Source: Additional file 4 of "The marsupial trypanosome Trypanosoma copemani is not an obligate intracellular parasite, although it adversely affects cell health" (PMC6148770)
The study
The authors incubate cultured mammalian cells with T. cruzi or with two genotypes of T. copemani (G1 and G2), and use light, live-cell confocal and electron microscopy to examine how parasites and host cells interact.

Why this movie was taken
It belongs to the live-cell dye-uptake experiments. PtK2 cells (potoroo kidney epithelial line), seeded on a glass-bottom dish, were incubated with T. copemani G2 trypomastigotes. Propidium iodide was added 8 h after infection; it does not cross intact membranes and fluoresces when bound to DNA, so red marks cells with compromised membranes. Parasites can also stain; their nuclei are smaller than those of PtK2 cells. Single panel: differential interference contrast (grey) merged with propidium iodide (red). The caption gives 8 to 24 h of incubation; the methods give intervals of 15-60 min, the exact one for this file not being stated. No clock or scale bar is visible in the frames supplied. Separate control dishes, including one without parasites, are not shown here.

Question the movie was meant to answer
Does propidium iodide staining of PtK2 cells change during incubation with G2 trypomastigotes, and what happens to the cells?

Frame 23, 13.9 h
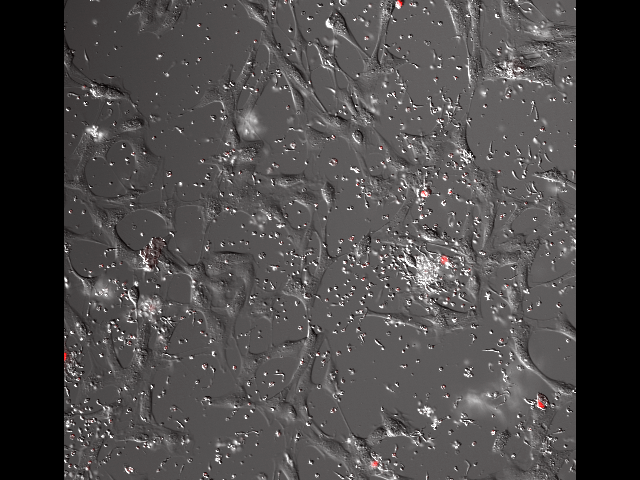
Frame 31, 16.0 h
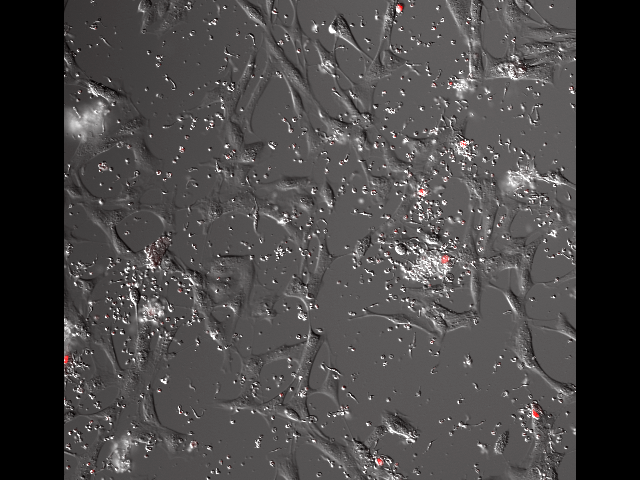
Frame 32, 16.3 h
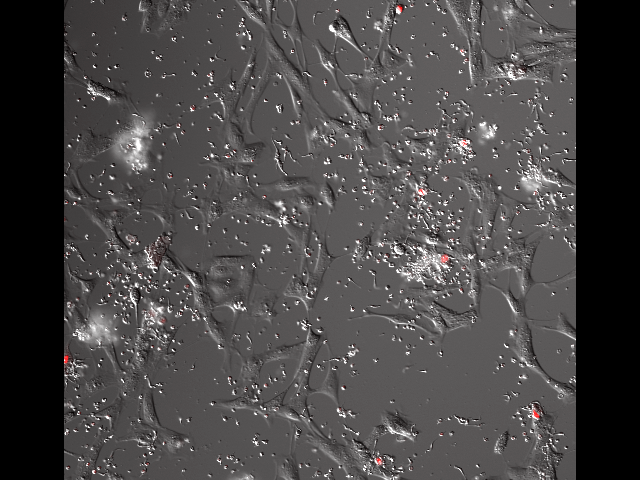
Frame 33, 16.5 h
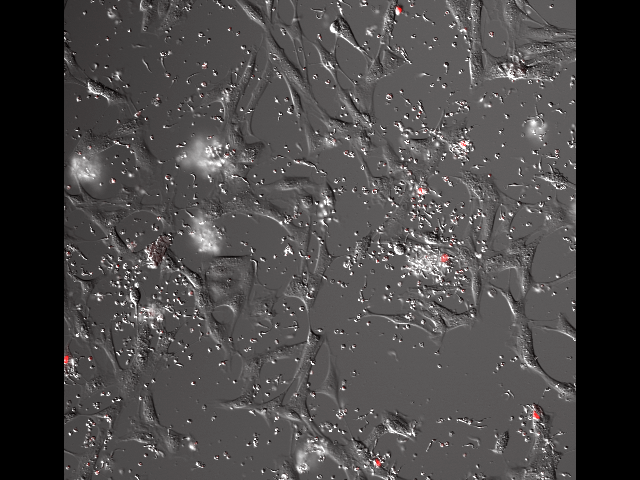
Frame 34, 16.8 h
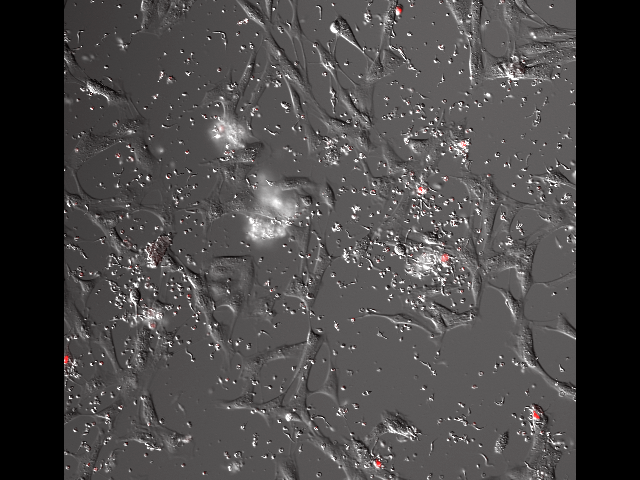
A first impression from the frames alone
PtK2 cells lose anchorage first and admit propidium iodide only afterwards. Seen: at each site an attachment gives way while no large stained body is visible, and stain appears one to a few frames later. The edge recoils near 14.1 h and stain appears by 14.4 h. The stalk collapses near 18.1 h and stain appears at 19.2 h. The tether snaps by 22.4 h and stain appears by 22.7 h. Known: death after loss of adhesion usually ends in late membrane rupture, whereas direct puncture should admit dye while the cell is still spread. Inference: the damage in this dish may act first on adhesion or contractility, with leakage as a late consequence. The first site is weakest because its stained body is small and could be dead parasites.

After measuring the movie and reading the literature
Some dying kidney cells let go before leaking
In one dish of marsupial kidney cells with trypanosomes, three of the four dying cells that could be followed lost an attachment about 16 minutes to an hour before a dye for leaky membranes lit their nuclei, which is common in dying cells and does not show that the parasites attack adhesion first.

The tests that would show cause are missing: no death, calcium or adhesion marker, no fast sampling, no parasite-free dish of matched density. What remains is an order of events in a handful of cells from one movie.

The first reader claimed that cells in this dish let go before they take up propidium iodide. This holds for 3 of 4 cells that can be scored. The tapered cell at the top keeps its tether to frame 54. At frame 55 it is a blebbing clump with no red on the body, and at 56 a nucleus is stained. The stalked cell at lower left collapses at frame 39 and stays unstained for four frames, about an hour, until 43. The rosette-bearing edge loses its lower attachment at frame 24 and stains from 25. The first reader doubted that small stain; the separate dye panel of Fig. 5 suggests a real nucleus partly masked by saturated grey light. The fourth cell contracts first, but loses a tether in the same frame as it stains.

Six new stained bodies appear in all. Of the other two, one has unclear origin and one, at the left edge under a parasite rosette, reddens without visible recoil. It is cut by the frame and cannot be scored, but it may be an exception. Another cell retracts and is still unstained at the end.

The inference that damage acts first on adhesion is untested. Two cells were shrinking or poorly spread for hours, and blebbing comes in the same interval as release, so letting go may be only the first visible sign of a death under way. Late dye entry is usual in slow cell death (established knowledge; the staurosporine arm of PMC3667183). Parasite-free Grace's medium also raises dye counts, though plain MEM does not. Fig. S1 shows stained nuclei in flat or elongated cells, so the order is not a rule. On the other side, many parasites lie around the stalked cell, and one site bears a rosette, so parasite action is not excluded.

The control movie is confluent and without stained host cells, and the Vero movie has no dye, so neither tests the order.

The paper reports detachment, blebbing, bursting and rising dye counts, and Fig. 5 shows the tapered cell before and after; the order is not stated in what I read. Adhesion loss caused by an extracellular protozoan is known for Trichomonas. What is left as new is a small detail of timing.

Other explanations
1. Parasites act first on adhesion or contractility, leakage downstream (about 13%). For: site 1 carries a parasite rosette from frame 1 and recoils before staining; Vero cells are lifted in Additional file 6; site 2 lies among parasites. Against: no obvious rosette on site 3; no adhesion readout; Fig. S1 shows PI-positive nuclei in apparently flat or elongated cells at 24 h, so staining without rounding also occurs in this system.

2. Membrane wounding first, too small or brief to see, then contraction and overt staining (about 13%). For: coarse sampling; the source paper reads PI as wounding; the left-edge cell and Fig. S1. Against: nothing above background on site 3 before release.

3. Focus or display delays the visible stain (about 4%). For: a nearby body fades with focus, and site 1 is partly masked. Against: low saturation, and that same body was sharp while site 2 was unstained.

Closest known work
Nearest: PMC6148770 (opened), the same dish; detachment, blebbing, bursting and PI uptake are reported. Left as new: only the frame order in 3 of 4 scorable cells.

PMC9696988 (passages opened): Trichomonas vaginalis causes HeLa rounding, loss of stress fibres and vinculin adhesions, and detachment. Same: an extracellular protozoan affects adhesion. Differs: parasite, protease inhibitors tested, no single-cell PI order in passages read. Its reference list has a title on loss of focal contacts preceding caspase-mediated steps (title only).

PMC3667183 (passages opened): clostridial beta-toxin gives rapid PI uptake; staurosporine-treated cells turn PI-positive late, as secondary necrosis. Same contrast of early and late PI entry; flow cytometry, no parasite.

PMC5748870 (passages opened): T. vaginalis and SiHa apoptosis; no order of detachment and PI in passages read.

PMC3490126 (search abstract only): T. cruzi and extracellular matrix.

My searches found no paper giving this order for T. copemani; they were limited to openly licensed titles and abstracts.

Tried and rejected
Saturation hiding early stain: too few saturated pixels. Focus hiding early stain at site 2: nearby stained body sharp at 39-42, which weakens but does not remove it. Site 1 as dead parasites only: less likely after the unmerged PI panel. Left-edge nucleus as pure field drift: under 1 px over frames 16-22, so real change, kept as a possible exception. Control late rounding as a matched case: follows nucleolar breakdown, looks mitotic.

